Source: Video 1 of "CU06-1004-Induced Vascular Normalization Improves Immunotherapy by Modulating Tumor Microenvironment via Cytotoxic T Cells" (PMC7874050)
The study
The authors test CU06-1004, a small molecule that acts on endothelial cells, alone and with an anti-PD-1 antibody in mouse tumours, and ask what it does to tumour vessels and immune cells.

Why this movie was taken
To follow an injected dye in living tumour tissue, in untreated and CU06-1004-treated groups. The text names Evans blue and a '20-s time-lapse movie'. The matching method is probably the dorsal skinfold chamber: GFP-expressing Lewis lung carcinoma cells in BALB/c nude mice, with fluorescent anti-CD31 antibody given intravenously to label vessels. There is one panel. The colours are not explained; probably red is anti-CD31 (vessel walls), green the injected dye and blue the tumour cells, all in display colours. The first frame is labelled 'Before', probably before dye injection; later frames carry a clock, ending at 41:20, probably min:s. No scale is given. It is not stated whether this file shows an untreated or a treated tumour, or both.

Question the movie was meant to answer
Where does the dye go over time, relative to the labelled vessels?

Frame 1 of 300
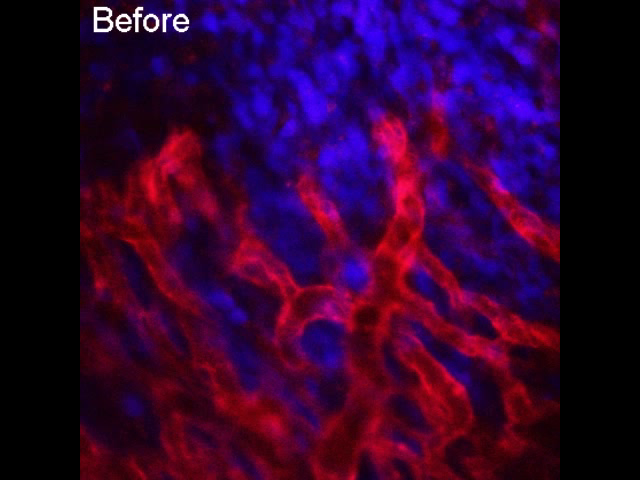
This is living tumour supplied by its own irregular vessels. Endothelial cells, presumably marked by anti-CD31, form the walls, which appear as paired bright edges around a darker lumen in the wide trunk. The trunk gives rise to branches of uneven calibre, and one branch curves around a small nest of cells that are probably tumour cells. Such cells pack densely at the far ends of the branches, where several vessels end bluntly; these may be growing tips, or vessels leaving the focal plane. If the antibody was given intravenously, the labelled walls were probably reached by blood, though that does not prove brisk flow now.

Normally, endothelial junctions hold back plasma proteins while small solutes pass. In many tumours, VEGF loosens these junctions and pericyte cover is poor, so plasma leaks, interstitial pressure rises and perfusion falters. Evans blue binds albumin, so if it is the dye here, its escape would report leakage of protein-sized cargo, and its arrival in each branch would report perfusion. CU06-1004 is being tested for its effect on such vessels, but this tumour's treatment is unknown.

At this baseline, no distinct dye signal is visible in lumens or between cells, so a later rise can be read as delivery or leakage.

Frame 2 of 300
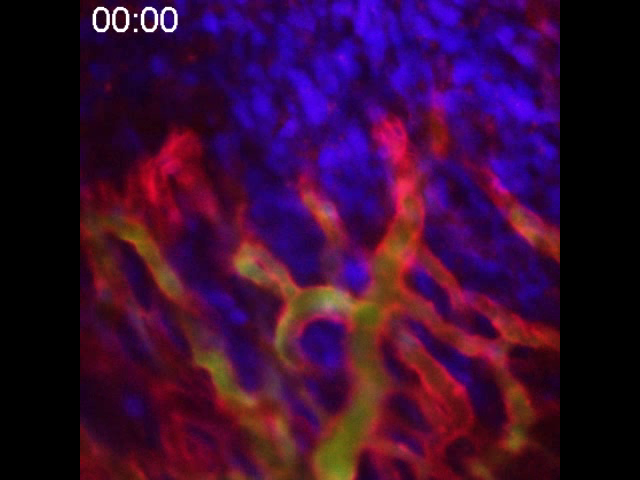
Blood has now carried the dye into much of this network, so those vessels are open to the circulation. It fills the lumen of the wide trunk, the curved branch and a long vessel to its left, with CD31-labelled walls still outlining the dye. The gap between "Before" and 00:00 is unknown, so flow speed and direction cannot be read from this step.

Delivery is uneven. Dye in the trunk's upward continuation fades before the blunt tip, and the cluster of endothelium at the far left end stays nearly dye-free, as does much of the fine network at the base. The antibody reached these walls earlier, so they are probably slowly or intermittently perfused, or are sprouts with little through-flow; a lumen outside the focal plane could look similar.

The nest inside the curved branch and the dense tumour cells show no clear dye, so the endothelium is holding most of it at this first time point. Slower leakage remains possible.

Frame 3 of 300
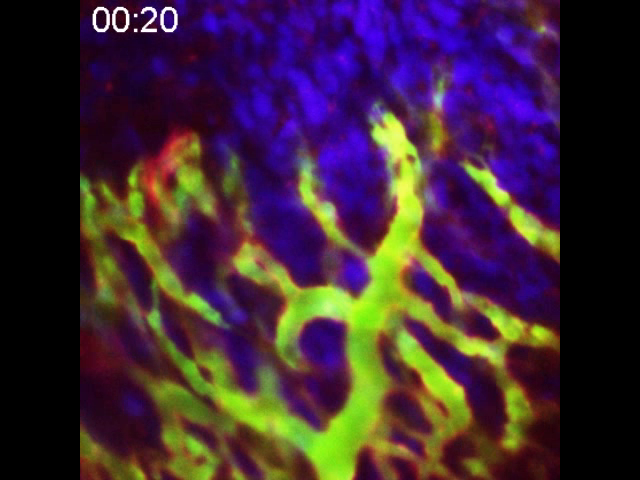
Blood has delivered a much more concentrated dye load to nearly the whole network within 20 seconds, far too fast for diffusion through tissue over such distances, so these lumens are connected and carrying flow. Dye now reaches the trunk's far tip, the right-hand branches and much of the fine network at the base, and reveals a left-hand vessel joining the trunk low down. My earlier suggestion that these were poorly perfused or blind sprouts was mostly wrong: they simply filled later. Only part of the far-left endothelial cluster remains CD31-positive with little dye, so it may be slow-flowing or lack an open lumen.

The endothelium is still retaining most of the dye. Its edges are sharp and the nest inside the curved branch stays dark, so the brightening is mainly plasma filling, not leakage. At the trunk's tip the dye ends in short, frayed projections, which could be fine sprouts or the first local escape; later frames should distinguish these. The CD31 rims are probably masked by the bright dye, not lost.

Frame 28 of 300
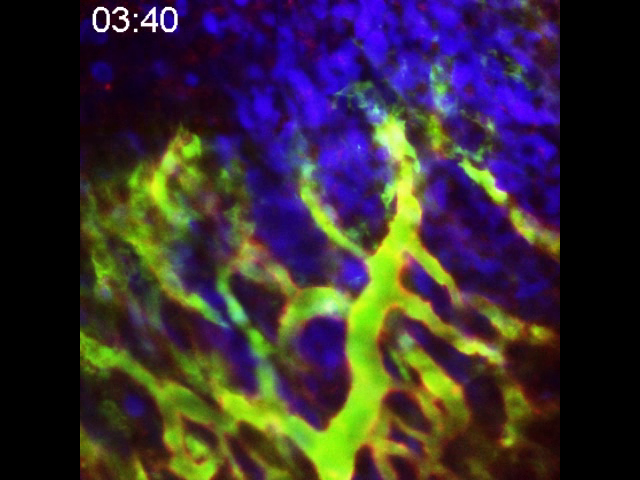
Dye is now escaping locally from the vessel ends while the main trunk still holds it. Around the trunk's tip, the short frayed projections have extended into a lacy web between tumour cells, too fast for new sprouts, so they were more likely early leakage. Similar webs appear beside the right-hand vessel end and beside the trunk's upper flank. From 01:40 to 03:40 the web at the tip covers more than twice the area, while the trunk's lumen hardly changes. The strands skirt cell bodies, suggesting that plasma is moving through narrow interstitial gaps, probably pushed by pressure through loose endothelial junctions.

By contrast, the lower trunk keeps a sharp, CD31-lined border and the nest inside the curved branch stays dark, so barrier quality varies within one network.

The far-left endothelial cluster fills by 00:40, so it was open but slightly slower to receive dye. At 01:40 the tissue shifts in depth: the tumour cells change texture across the field, and the narrow vessel left of the curved branch begins to brighten as a neighbouring one fades. That swap is therefore more likely a change of focus than rerouted flow. The left-hand network loses its crisp edges too, but its CD31 walls blur with it, so this is only weak evidence of leakage there.

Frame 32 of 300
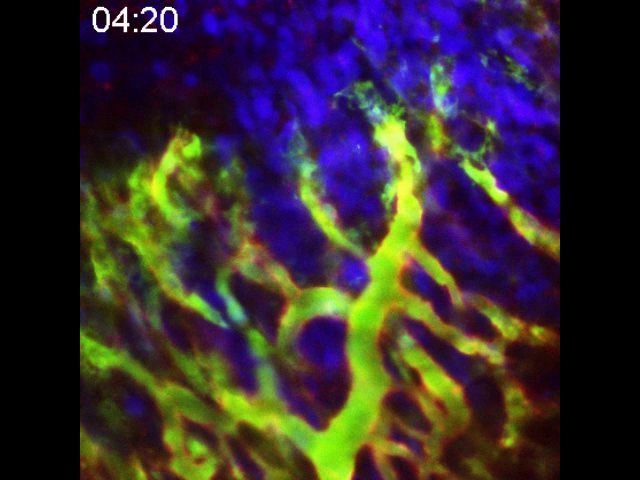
A shift of the tissue in depth dominates these 40 seconds. At 04:00 the trunk, curved branch and narrow vessel all dim together, by about a tenth in the curved branch and two-fifths in the narrow vessel, while the tumour cells change texture; the trunk and narrow vessel partly recover by 04:20. So many vessels changing at once cannot be read as rerouted flow. The fine strand of dye beyond the thin branch left of the upper trunk strengthens in the same step, so it has probably moved into focus; dye was already there within the first minute.

Small gains survive the shift. The web at the trunk's tip and the patchy ring around a cell-sized dark space near the right-hand vessel end both finish about a tenth brighter than at 03:40. Dye that outlines cells without filling them supports passage through interstitial gaps. The web's footprint hardly grows, so over this short step dye is deepening in existing outlets more than spreading.

The endothelium of the lower trunk and curved branch still holds a sharp dye boundary, and the nest stays dark.

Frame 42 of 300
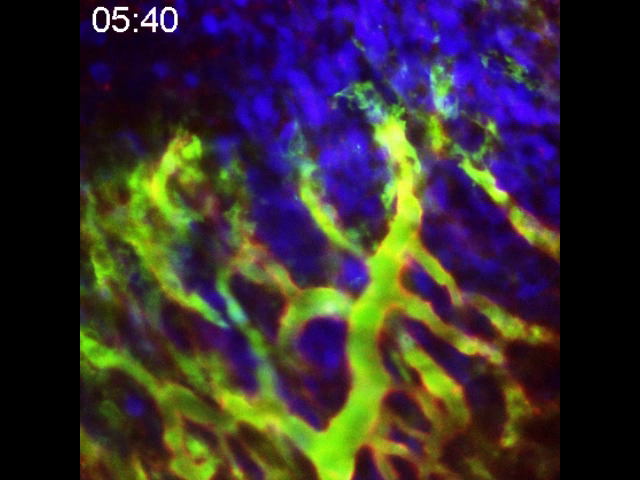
Leakage continues steadily at the vessel ends. Over these 80 seconds the web at the trunk's tip becomes about a quarter brighter and covers somewhat more ground, and the web at the right-hand vessel end brightens by about a seventh. The trunk's lumen stays evenly filled meanwhile, so plasma is still supplying dye. A gain this steady suggests that the pressure or concentration difference across these leaky ends has not yet run down, though neither is measured here.

Dye gains ground elsewhere too. A mottled patch strengthens slightly in the angle between the upper trunk and its thin left branch, small spots and strands brighten along the tumour-facing edge of the left-hand network, and a first faint haze appears just beyond the far-left vessel end. Their gradual appearance suggests that weaker outlets in the endothelium are slowly loading nearby interstitial gaps; a slight focal change could contribute, especially on the left.

The lower trunk and curved branch keep their CD31-lined boundaries and the enclosed nest stays dark, so their endothelium still restricts this dye more than five minutes into the recording.

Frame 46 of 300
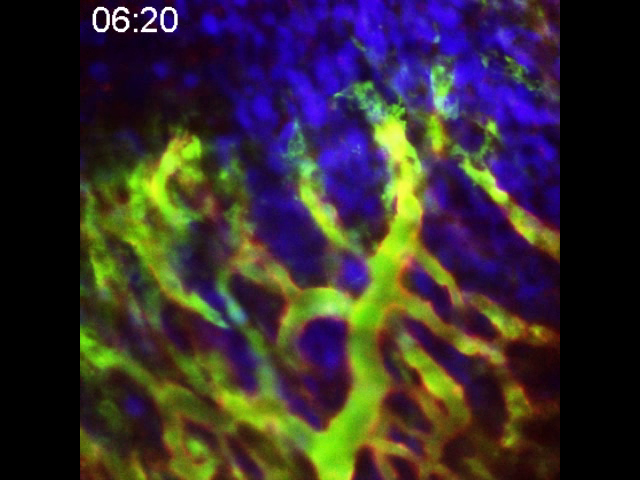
This step shows mostly a brief movement of the tissue, so leakage cannot be judged over these 40 seconds. At 06:00 the trunk, the curved branch and the narrow vessel beside it dim together, then mostly recover by 06:20, and the tumour cells change texture in the same frame. At the same time the dye loop around a cell-sized space beyond the thin left branch sharpens. Unconnected structures changing together point to a shift in focal depth, perhaps from breathing, which also makes intermittent flow in the narrow vessel an unlikely reason for its dimming.

The web at the trunk's tip dims with the vessels and is back to its 05:40 brightness by 06:20, while the haze beyond the far-left vessel end keeps strengthening slightly through the shift. Slow leakage has therefore probably not stopped.

The curved branch's endothelium still holds its boundary, and the nest it surrounds remains dark.

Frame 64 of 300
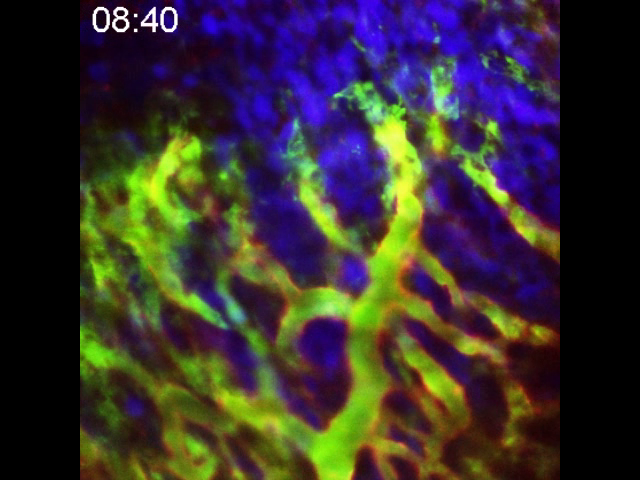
Leakage continues at almost every outlet while plasma keeps supplying dye. Over these 140 seconds the web at the trunk's tip brightens by about a third and spreads a little, and the strands at the right-hand vessel end strengthen by nearly a fifth. The middle trunk's lumen stays close to constant, so rising plasma dye does not explain the gain.

The left-hand network is leaking too. Dye spreads as a faint haze into the tumour-facing tissue beyond the far-left vessel end, where it rises by more than half from a low level, and some dark gaps between the left-hand vessels fill in. The haze strengthens from frame to frame, unlike the earlier dimming and recovery, which favours real accumulation in the interstitium.

The trunk's sustained dye fits albumin-bound Evans blue, which is known to leave plasma slowly (PMC5937594), but does not identify the dye.

The curved branch still keeps its CD31-lined border and the nest stays dark although dye fills the vessel around it, so leakiness probably reflects local wall quality more than dye supply.

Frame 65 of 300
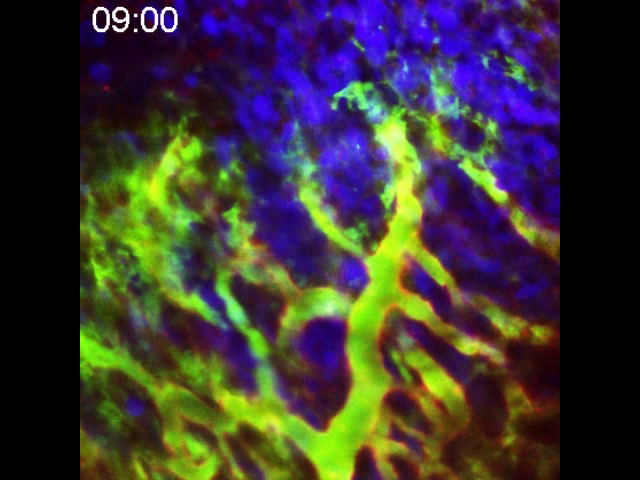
The tissue has most likely shifted in depth over these 20 seconds, so most of the change is not new leakage. The tumour cells change texture across the field. The narrow vessel left of the curved branch brightens and sharpens along its length, and a thin strand right of the lower trunk becomes distinct. Meanwhile, the dye loop beyond the thin left branch fades, as does the patch above the right-hand vessel end. Dye cannot plausibly leave the interstitium in one place and fill separate vessels elsewhere this fast, whereas a small movement of living tissue would do both. The sudden brightening of the web at the trunk's tip belongs to the same step.

The new plane shows the narrow vessel as an apparently continuous, uneven channel reaching the left-hand limb near the trunk. It has little visible CD31 rim, perhaps because its wall is thin or poorly labelled.

The haze beyond the far-left vessel end survives the shift and is slightly stronger in the new plane, which supports real accumulation there. The curved branch's endothelium still holds its boundary, and the nest remains dark.

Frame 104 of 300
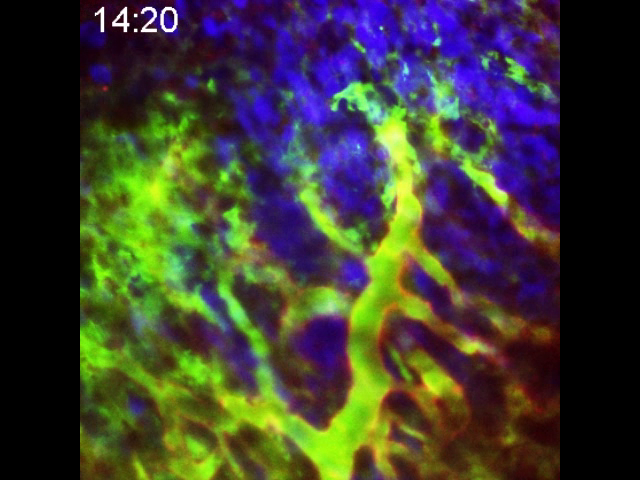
Leakage from the left-hand network is now turning a set of distinct vessels into a dye-loaded tissue bed. Over these five minutes the interstitium just beyond the far-left vessel end doubles in brightness and the gaps between vessels fill, without a sudden step. Such a steady build-up is hard to explain by focal shifts alone. The left-hand vessels lose their outlines for two probable reasons: dye outside approaches the level inside, and their CD31-labelled walls fade as well, which suggests that the plane is slowly drifting away from them.

Dye also starts to enter the tumour. Scattered bright spots and a faint veil appear along the margin of the dense cells next to the bed, about doubling a low signal, while most of the mass stays dark. Tightly packed cells may resist interstitial flow more than the looser stroma does. The web at the trunk's tip gains about a fifth, whereas the one at the right-hand vessel end stops gaining after about 11:40.

The outermost right-hand branch and the curved branch dim, and the middle trunk falls slightly. Plasma dye may be starting to fall, but drift in depth could do the same. The curved branch's nest stays dark.

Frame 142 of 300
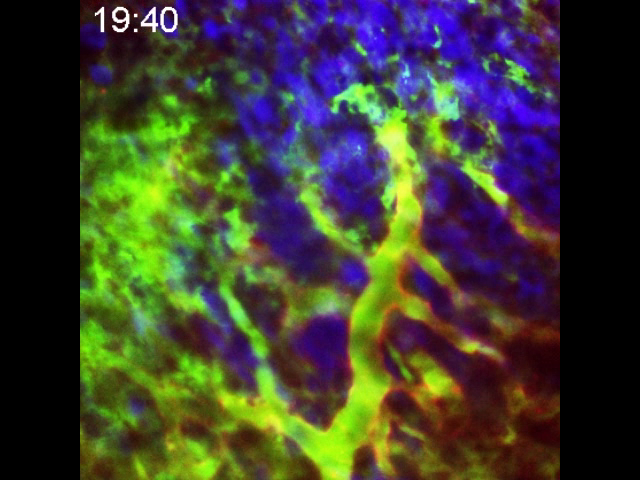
Leaked dye is now advancing beyond the left-hand bed, while the bed itself fills more slowly. Over these five minutes the bed gains about a tenth, but in the dark tissue above it dye goes from covering a few percent of the area to nearly a third, as a mottled veil of strands and spots. The margin of the dense tumour mass beside it also takes up dye, its signal rising by about half, so packed cells slow entry but do not stop it. Creep through the interstitium from the loaded bed is the likeliest source; leakage from vessels outside the plane could add to it.

The two vessel-end webs now behave differently. The one at the trunk's tip still gains slightly, so drainage or back-diffusion there is slow; poor lymphatic clearance, common in tumours, is one possible reason. The one at the right-hand vessel end fades by about a tenth.

The curved branch and the middle trunk both dim by more than a tenth while the narrow vessel beside them stays bright. A slow drift in depth, seen also in the tumour cells' changing texture, explains part of this; falling plasma dye may explain the rest. The curved branch's enclosed nest still shows no clear dye.

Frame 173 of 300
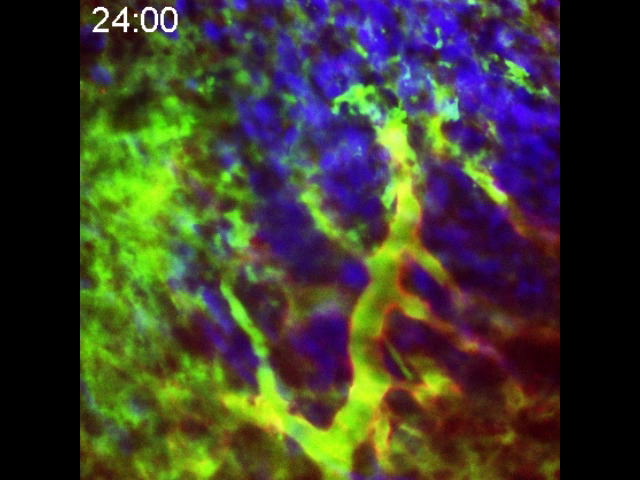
Dye keeps advancing away from the left-hand bed. Over these four minutes the mottled veil in the formerly dark tissue above it thickens by more than half and comes to cover nearly two-thirds of that area, without any sharp vessel lighting up there. The margin of the dense tumour mass gains as well, while the bed itself changes little. Slow interstitial spread from the loaded bed is therefore the likeliest source, though leakage from vessels below the focal plane could add to it. Below, the diagonal vessel that crosses toward the left-hand limb loses its outline; CD31 walls across the left also fade, so drift in depth contributes to this as well as dye building up around it.

Meanwhile, the right-hand branches dim toward their far ends, the curved branch loses about two-fifths of its dye signal, and the middle of the trunk about a sixth. Such widespread dimming gives some support to a falling plasma dye level, but the narrow vessel stays bright, so a change in depth or uneven flow must still contribute.

Dye at the trunk's tip is retained with little change, whereas the web at the right-hand vessel end fades by about a fifth. The nest inside the curved branch still shows no clear dye.

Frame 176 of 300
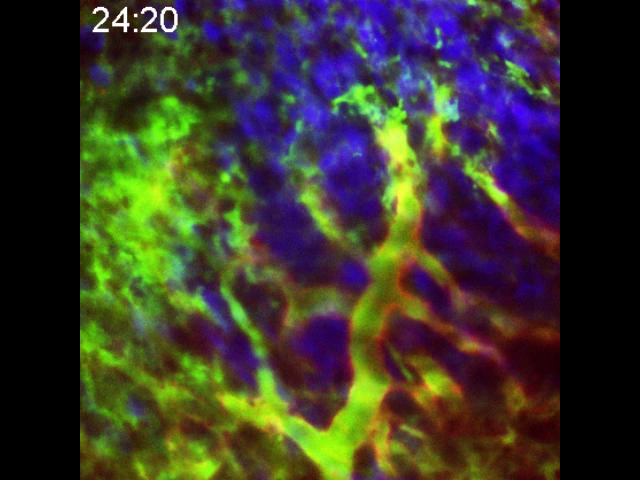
The tissue has probably moved back in depth within these 20 seconds, so this step tests the earlier changes more than it shows new leakage. The tumour cells change texture, and the narrow vessel and the thin strand right of the lower trunk fade together, the reverse of their brightening at 09:00. Meanwhile the curved branch and several right-hand branches show clearer CD31-lined walls, and the diagonal vessel at lower left regains its outline. Unconnected vessels switching at once fit a focal shift better than rerouted flow.

Part of the curved branch's fading, and of the blurring on the left, was therefore loss of focus. Yet the curved branch's lumen remains far duller than in the first minutes even with its walls clearer, so a falling plasma dye level or weaker filling remains possible.

The left-hand bed looks patchier, with darker gaps reopening, and the veil above it fades by about a fifth, but both stay well loaded in this plane too. That supports real leakage and real spread. The nest inside the curved branch is still dark, so its endothelium has let little dye through after 24 minutes.

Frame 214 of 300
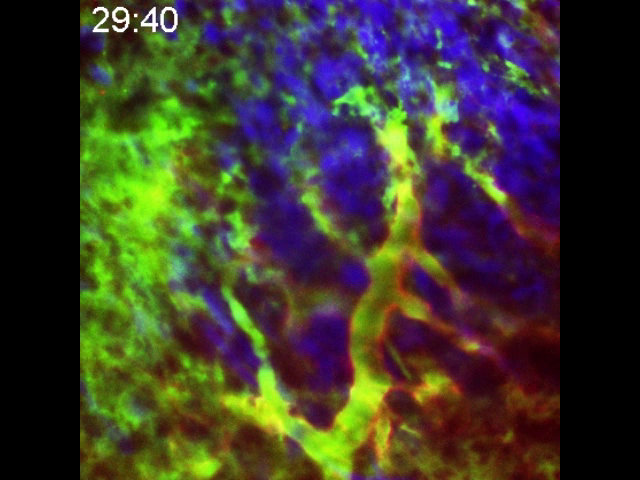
The left-hand bed is close to full, and dye goes on creeping outward from it. From 24:40 to 29:40 the bed gains only a few percent, while the veil in the tissue above gains about a sixth and the margin of the dense tumour mass a little; a dark pocket just above the bed shrinks in contrast but persists. Interstitial transport is slow, perhaps because little pressure difference is left to drive it, though pressure is not measured.

The largest step comes early. At 24:40 the narrow vessel brightens again as the diagonal lower-left vessel loses its outline, reversing the 24:20 step, so tissue depth has most likely shifted back.

In this steadier plane the narrow vessel keeps sharp edges against its neighbouring cells, so its wall also holds dye well despite showing little CD31 rim. The curved branch and the middle trunk each dim by about an eighth, gradually and without a jump, which fits a slowly falling plasma dye level, though drift in depth or bleaching could contribute. The curved branch's nest shows no clear dye entry, and the trunk tip's leaked web fades only slightly, so clearance there remains slow.

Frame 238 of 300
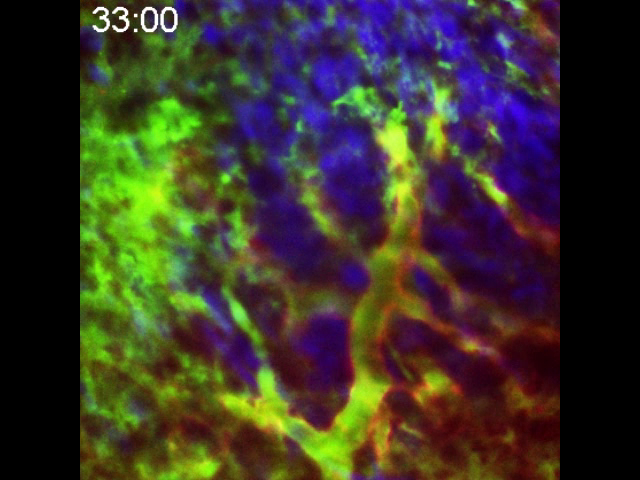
Dye still spreads into tissue, slowly, while the lumens dim. From 29:40 to 32:20 the veil above the left-hand bed and the tissue at lower left each gain about a tenth, and the tumour margin gains slightly. The bed itself and the web at the trunk's tip barely change, so either little dye now crosses the leaky walls there or entry and removal nearly balance; these frames cannot separate the two.

The middle trunk continues a gradual dimming between its CD31-labelled walls, already visible over the preceding minutes. This fits slowly falling plasma dye, though drift in depth or bleaching could share in it.

By 33:00 the narrow vessel and the thin strand beside the lower trunk dim together, the upper veil fades by about a fifth from 32:20, and darker gaps open in the lower-left tissue, while the tumour cells change texture. This resembles the 24:20 step, so the tissue has probably shifted in depth again, and the last part of the trunk's dimming belongs to it.

The curved branch's nest remains without clear dye after 33 minutes, so the contrast between retaining and leaky sites persists.

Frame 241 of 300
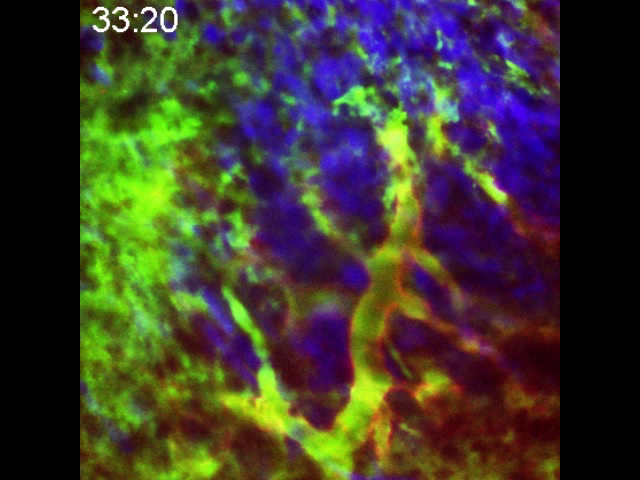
The tissue has most likely moved back in depth within these 20 seconds, so no new leakage can be claimed. The narrow vessel and the thin strand beside the lower trunk brighten together, while the diagonal vessel at lower left breaks into patches and blends with the dye-loaded tissue around it. The veil above the left-hand bed returns to its brightness before 33:00. This reverses the 33:00 step and repeats the 24:40 one, and plasma could hardly refill one vessel and drain another in such matched, repeated swaps. The left-hand bed changes in texture but stays heavily loaded, so its leaked dye is still being retained.

The middle trunk recovers only slightly and stays dull between its CD31-labelled walls even though the narrow vessel has fully recovered, so depth alone may not explain that dullness. Plasma dye may be falling enough to show in the trunk, but the bright base of the trunk and narrow vessel argue against a simple, uniform decline. The web at the trunk's tip holds its place, and the curved branch's nest remains without clear dye.

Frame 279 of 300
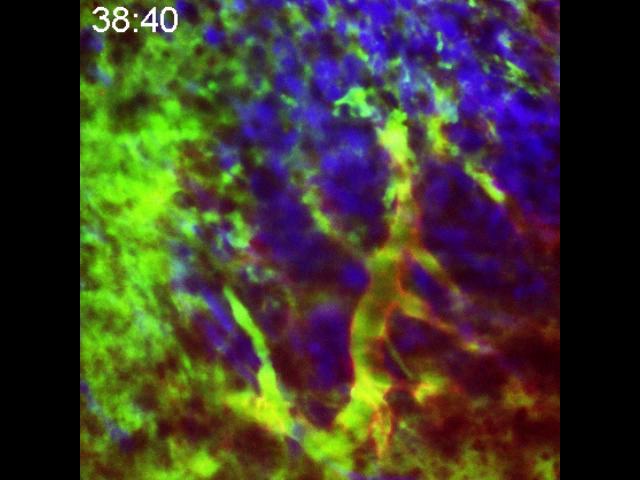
Dye is still creeping outward, although the left-hand bed itself is close to a standstill. Over these five minutes the bed gains only a few percent, while the veil in the tissue above it gains about a fifth and by now covers nearly nine-tenths of that area; the tumour margin gains about a tenth and the lower-left tissue a little as well. The small dark pocket just above the bed persists within the veil, so spread goes around some structures rather than through them.

The focal plane drifts without jumps, with the narrow vessel bright and sharp-edged throughout. The middle trunk remains dull between its CD31-labelled walls, without a clear further decline, so plasma clearance remains unproven.

The curved branch fades further, by more than a quarter and mostly before 37:00, until it almost vanishes, while the thin strand beside the trunk stays distinct. Gradual drift out of its plane or falling dye could explain this; sudden emptying could not. The enclosed nest still shows no clear dye, and the web at the trunk's tip stays in place, so retaining and leaky sites remain distinct after more than 38 minutes.

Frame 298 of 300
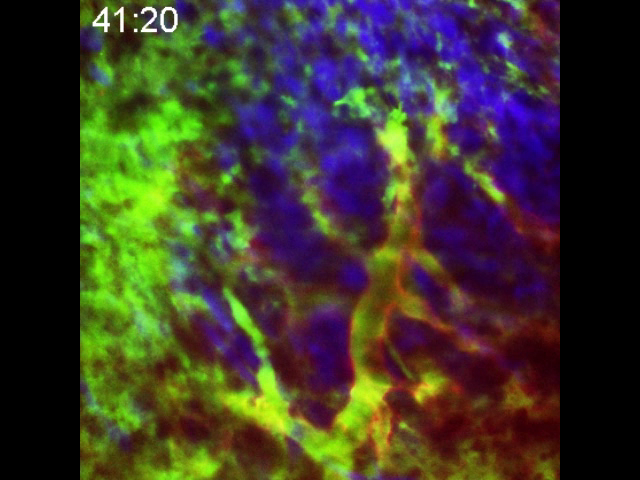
The tissue holds most of its leaked dye to the end of the recording, and outward spread is no longer detectable. Between 39:00 and 40:00 the middle trunk, the upper veil, the tumour margin and the web at the trunk's tip all dim together, mostly by about a tenth to a sixth, and some partly recover by 41:20. Separate lumens and tissue spaces would hardly clear in step, so a small depth change or bleaching is likelier than drainage, and it could hide any last slow spread. The left-hand bed loses only a few percent, and the dark pocket above it stays put.

The right-hand vessel end also looks duller, for which slowly falling plasma dye is a possible contributor.

The curved branch stays faint, and its nest shows no clear dye after 41 minutes. In this one network, dye filled the lumens within the first frames, escaped early at vessel ends, then over tens of minutes loaded the left-hand bed and spread beyond it into the tissue above and the tumour margin. Permeability was therefore local, but without the treatment identity or a labelled comparison, nothing here shows an effect of CU06-1004.

